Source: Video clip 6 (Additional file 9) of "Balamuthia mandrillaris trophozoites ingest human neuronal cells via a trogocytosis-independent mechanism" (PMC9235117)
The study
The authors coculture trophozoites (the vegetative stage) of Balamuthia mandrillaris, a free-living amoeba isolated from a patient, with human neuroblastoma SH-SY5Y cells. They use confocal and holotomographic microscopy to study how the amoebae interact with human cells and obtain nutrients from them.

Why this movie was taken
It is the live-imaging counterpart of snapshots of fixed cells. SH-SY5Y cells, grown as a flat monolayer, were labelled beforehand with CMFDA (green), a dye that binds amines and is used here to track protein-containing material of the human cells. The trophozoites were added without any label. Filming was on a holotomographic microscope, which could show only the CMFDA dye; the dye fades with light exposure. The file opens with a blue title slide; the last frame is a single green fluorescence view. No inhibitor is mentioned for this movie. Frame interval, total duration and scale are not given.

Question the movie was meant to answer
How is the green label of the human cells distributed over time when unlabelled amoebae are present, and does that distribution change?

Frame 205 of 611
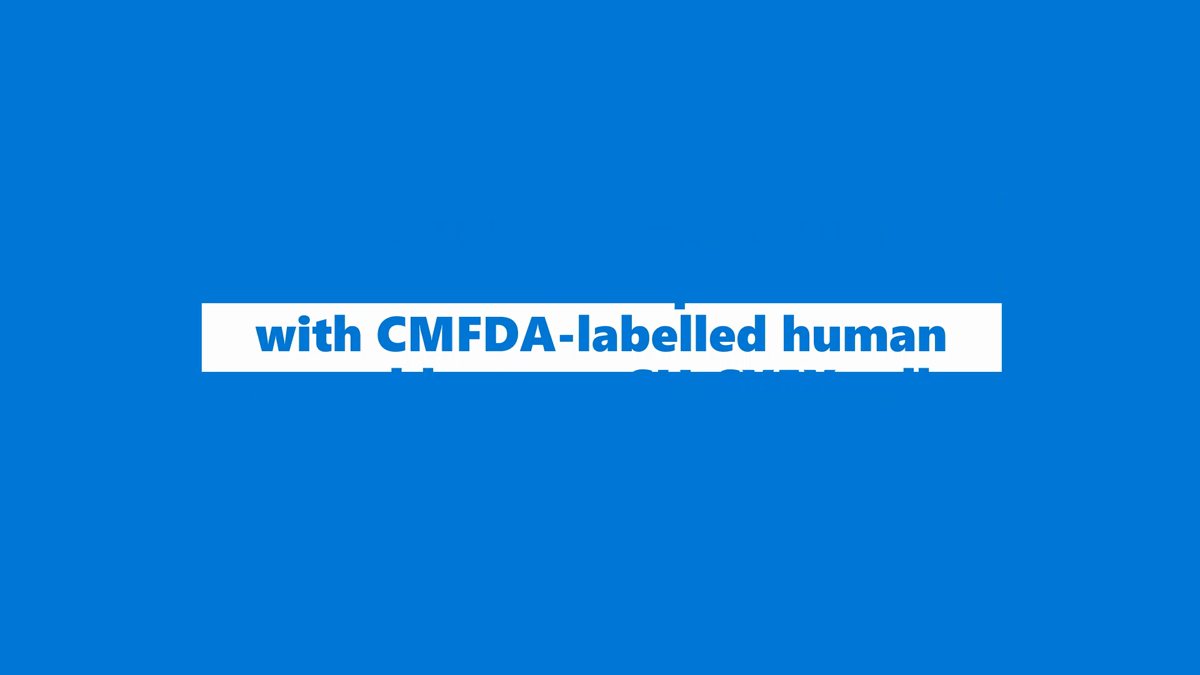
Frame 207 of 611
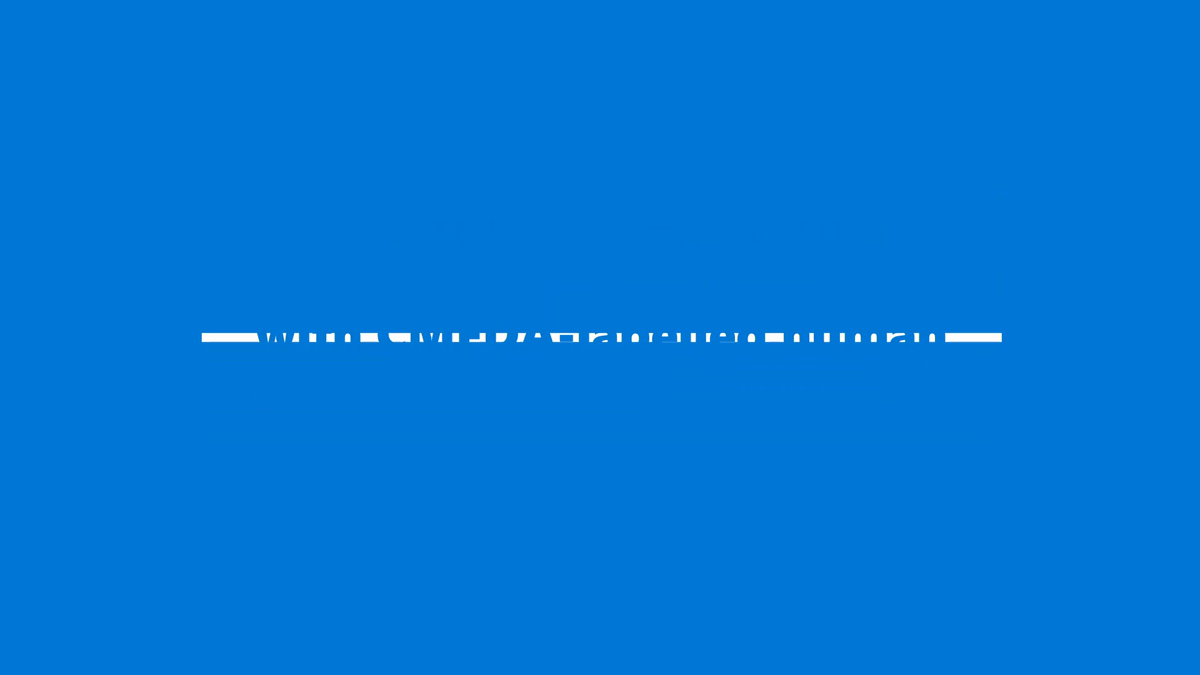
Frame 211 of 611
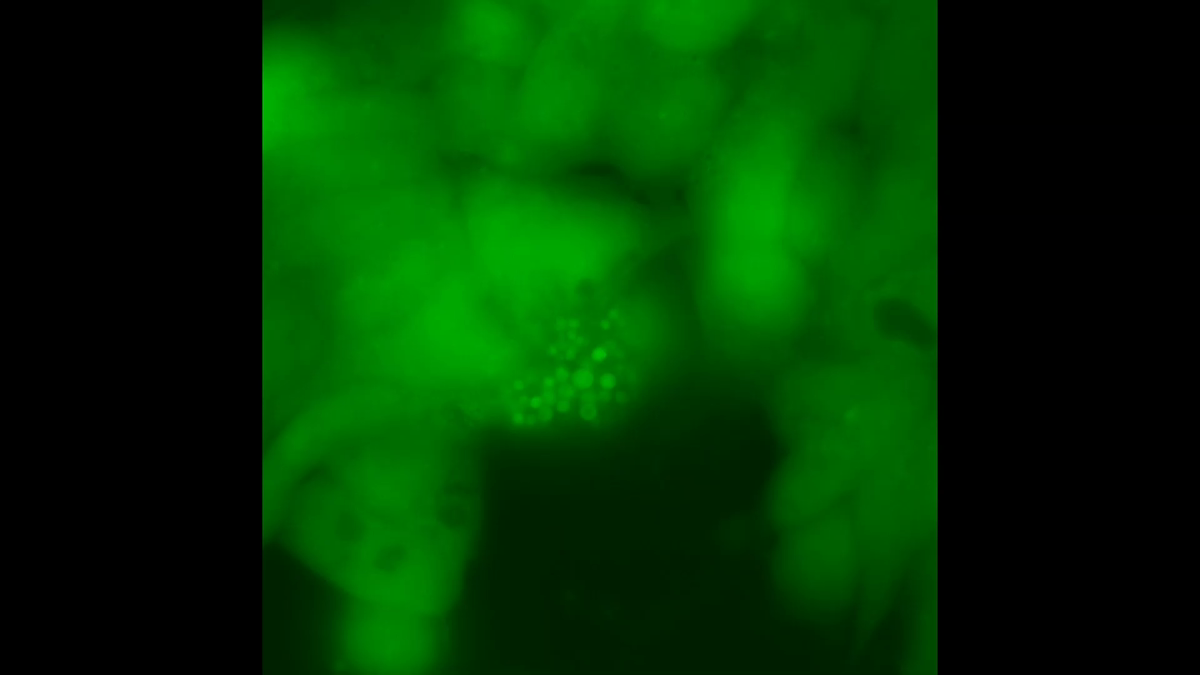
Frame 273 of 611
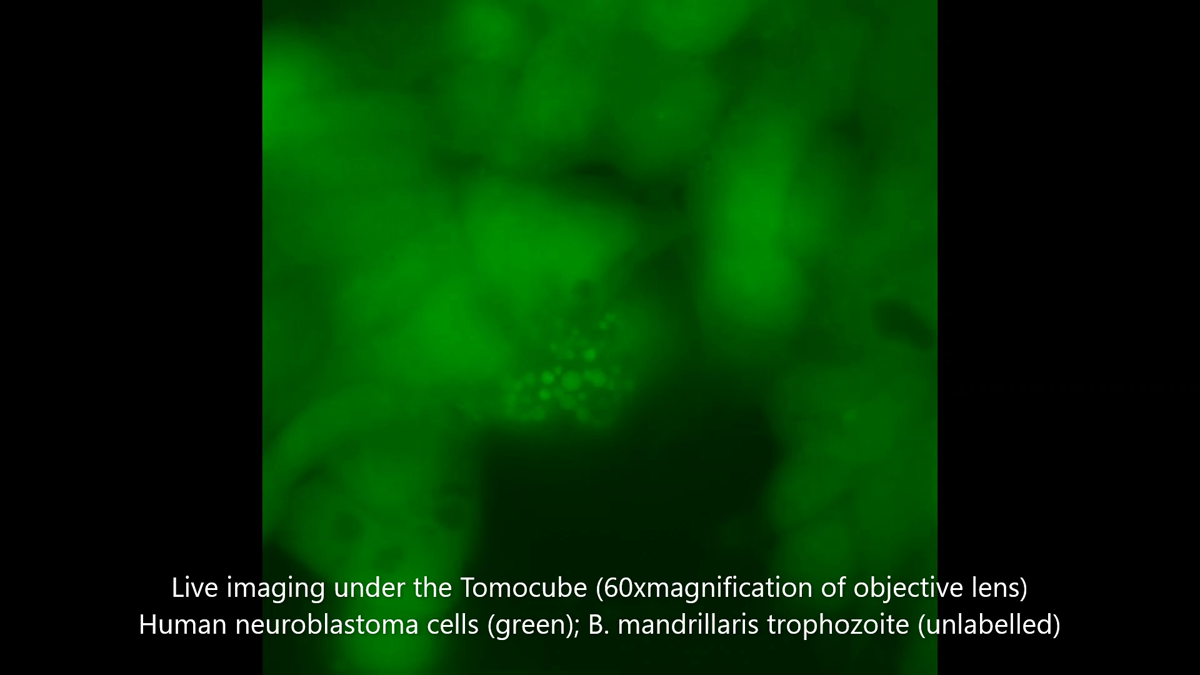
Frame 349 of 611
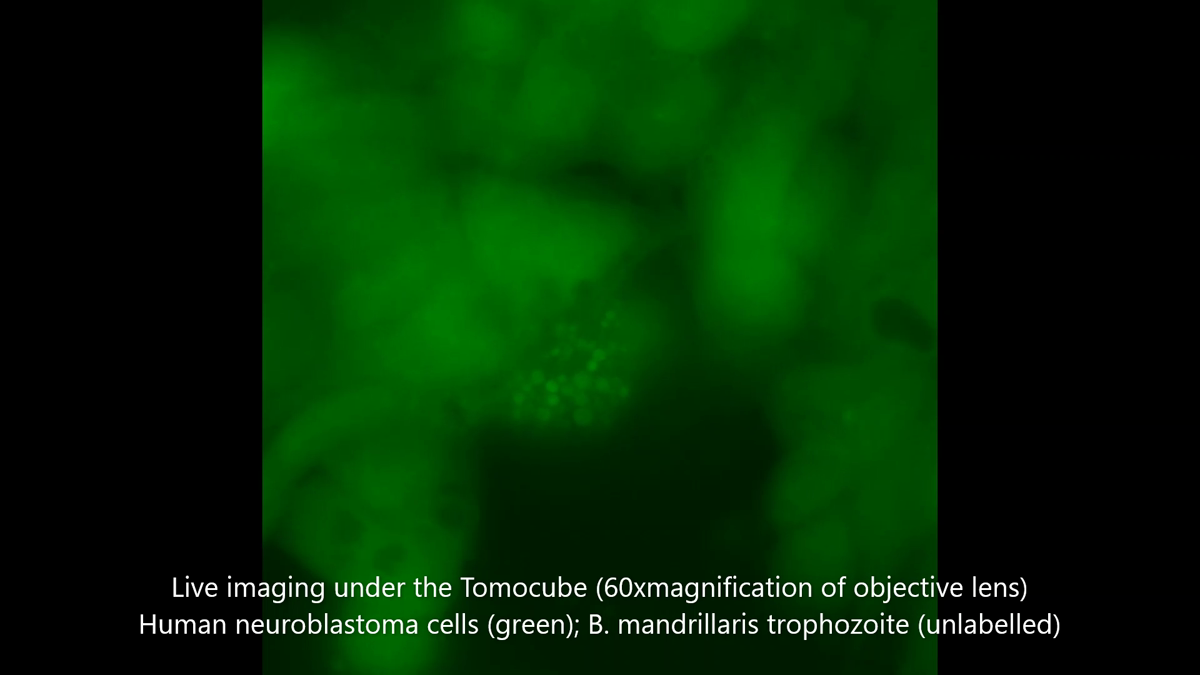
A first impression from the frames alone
Human-cell CMFDA is packed into about thirty mobile round bodies inside one cell-sized patch, probably food vacuoles of an unlabelled trophozoite. Seen: the human cells carry diffuse label, but this patch holds discrete round bodies of unequal size that shift and swap places as one group while neighbouring human cells stay fixed. Established: CMFDA was loaded only into human cells and is largely retained in them. Inference: human cytoplasmic material has been taken up in many small portions and is carried by cytoplasmic streaming. The packaging is already present when imaging begins, so the uptake route (bites, drawn-in cytosol, debris from lysed cells) is not shown. A vesiculating human cell is the main alternative.

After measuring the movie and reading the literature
Amoeba carries many small pieces of human cell
In the one cell filmed, an unstained amoeba lying against dyed human cells holds about two to three dozen small, jostling round bodies filled with the human cells' green dye, as the authors themselves show and report.

Human neuroblastoma cells in this movie are filled evenly with green dye. At the edge of a bare gap, one cell-sized patch is different: its green sits in discrete round bodies. The first reader saw this correctly. Strict blob detection gives 22-24 bodies in the patch at three early images (28-33 at a looser, unspecific threshold) against 2-6 in the rest of the field. Their arrangement decays, texture correlation falling to 0.17 after 20 distinct images while three human-cell regions hold at 0.78-0.87. A frozen, dimmed and noisy copy of the first image gives 0.57 px of apparent motion; the real bodies give 7.9 px (14 tracked).

One detail needs correcting. The bodies do not travel as a group: mean shift is below 2 px, 9 of 14 keep their nearest neighbour and 3 of 91 pairs change order. In-plane rotation explains little of the motion. Streaming and out-of-plane turning are both untested.

What is the patch? A marker for the amoeba, a membrane marker, filming from first contact and an amoeba-free dyed culture would settle it, and none is available. The label-free view the first reader asked for is, however, printed. Fig. 4B outlines a granular, tapering trophozoite in this same field, and that outline, scaled by eye, contains the cluster. The paper says amoebae given CMFDA directly show no labelled component (figure S2 not available) and shows similar granules in a fixed trophozoite. Human-derived material inside the amoeba is the best reading for this one cell. Food vacuoles are the ordinary inference; neither a membrane nor the authors' 'nonmembranous' is tested.

None of this is new. The authors report ingestion of human protein as spherical granules, cite this clip, and draw it in the graphical abstract. Similar packaged fragments are known in Entamoeba and Naegleria.

The re-examination adds cautions. Bodies are present from the first image and do not increase: 19-24 to frame 365, then 8-14. Dimming alone does not lower the count and blur lowers it to 15-19, so the late fall is partly unexplained; turning, focus and loss of dye stay open. Uptake is therefore not shown, though balanced gains and losses are not excluded. Fig. 4B's last panel is nearly as bright as its first, while the movie halves, so the change in its insets is not evidence of lost cytoplasm. The text's '13 min' is labelled 00:00:13 and would equal playback time at an assumed 30 frames per second.

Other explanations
(a) Vesiculating or dying human cell: about 4%. Against: matched label-free images show a granular cell with a pseudopod-like extension at this place. For: no amoeba-free CMFDA movie rules it out. (b) Non-membranous protein granules, the authors' wording: about 15-20%. Nothing here tests membrane; the text also calls them 'vesicles'. (c) Dye leaked from human cells and concentrated by the amoeba: about 5%. Against: direct CMFDA left amoebae unlabelled, by text only. (d) Bodies on or under the amoeba: about 5%; one plane cannot exclude it, confocal Fig. 3F argues against. (e) Drift, compression or bleaching artefact: <1%.

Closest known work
PMC9235117 (opened; source) is nearest: same clip, same cell, same conclusion. Left over as new: only the body count, the jostling measurement and the lack of increase, in one cell. PMC5574710 (opened, passages): Entamoeba histolytica takes many fragments of live human cells (DiD) and whole CMFDA-labelled heat-killed cells; different amoeba. PMC5524646 (opened, passages): live imaging of E. histolytica ingesting CellTracker-dyed CHO cells into 'trogosomes'; shows uptake, different species. PMC11964265 (opened, passages): Naegleria fowleri with ingested parts of tdTomato human cells visible in vacuoles; different genus and label. PMC8616307 (search result only): review of trogocytosis in single-celled organisms.

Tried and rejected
Drift as cause of movement: rejected. Bleaching, noise or saturation as cause of bodies or motion: rejected (static control). Group transport: mean shift below 2 px. In-plane rotation of a rigid cluster: explains little. Growth in number: not found; the late fall is not bleaching, and blur accounts for only part. A low-threshold peak search found 40 peaks outside the outline on cell edges and texture against 29 inside; that detector is not specific, so it does not by itself show that bodies are confined to the amoeba. Control-region tracks also moved (median 2.2-9.9 px) because they follow weak texture, so track lengths alone are not proof; correlation and the static control are. Numerical matching of Fig. 4B to frames was impossible.

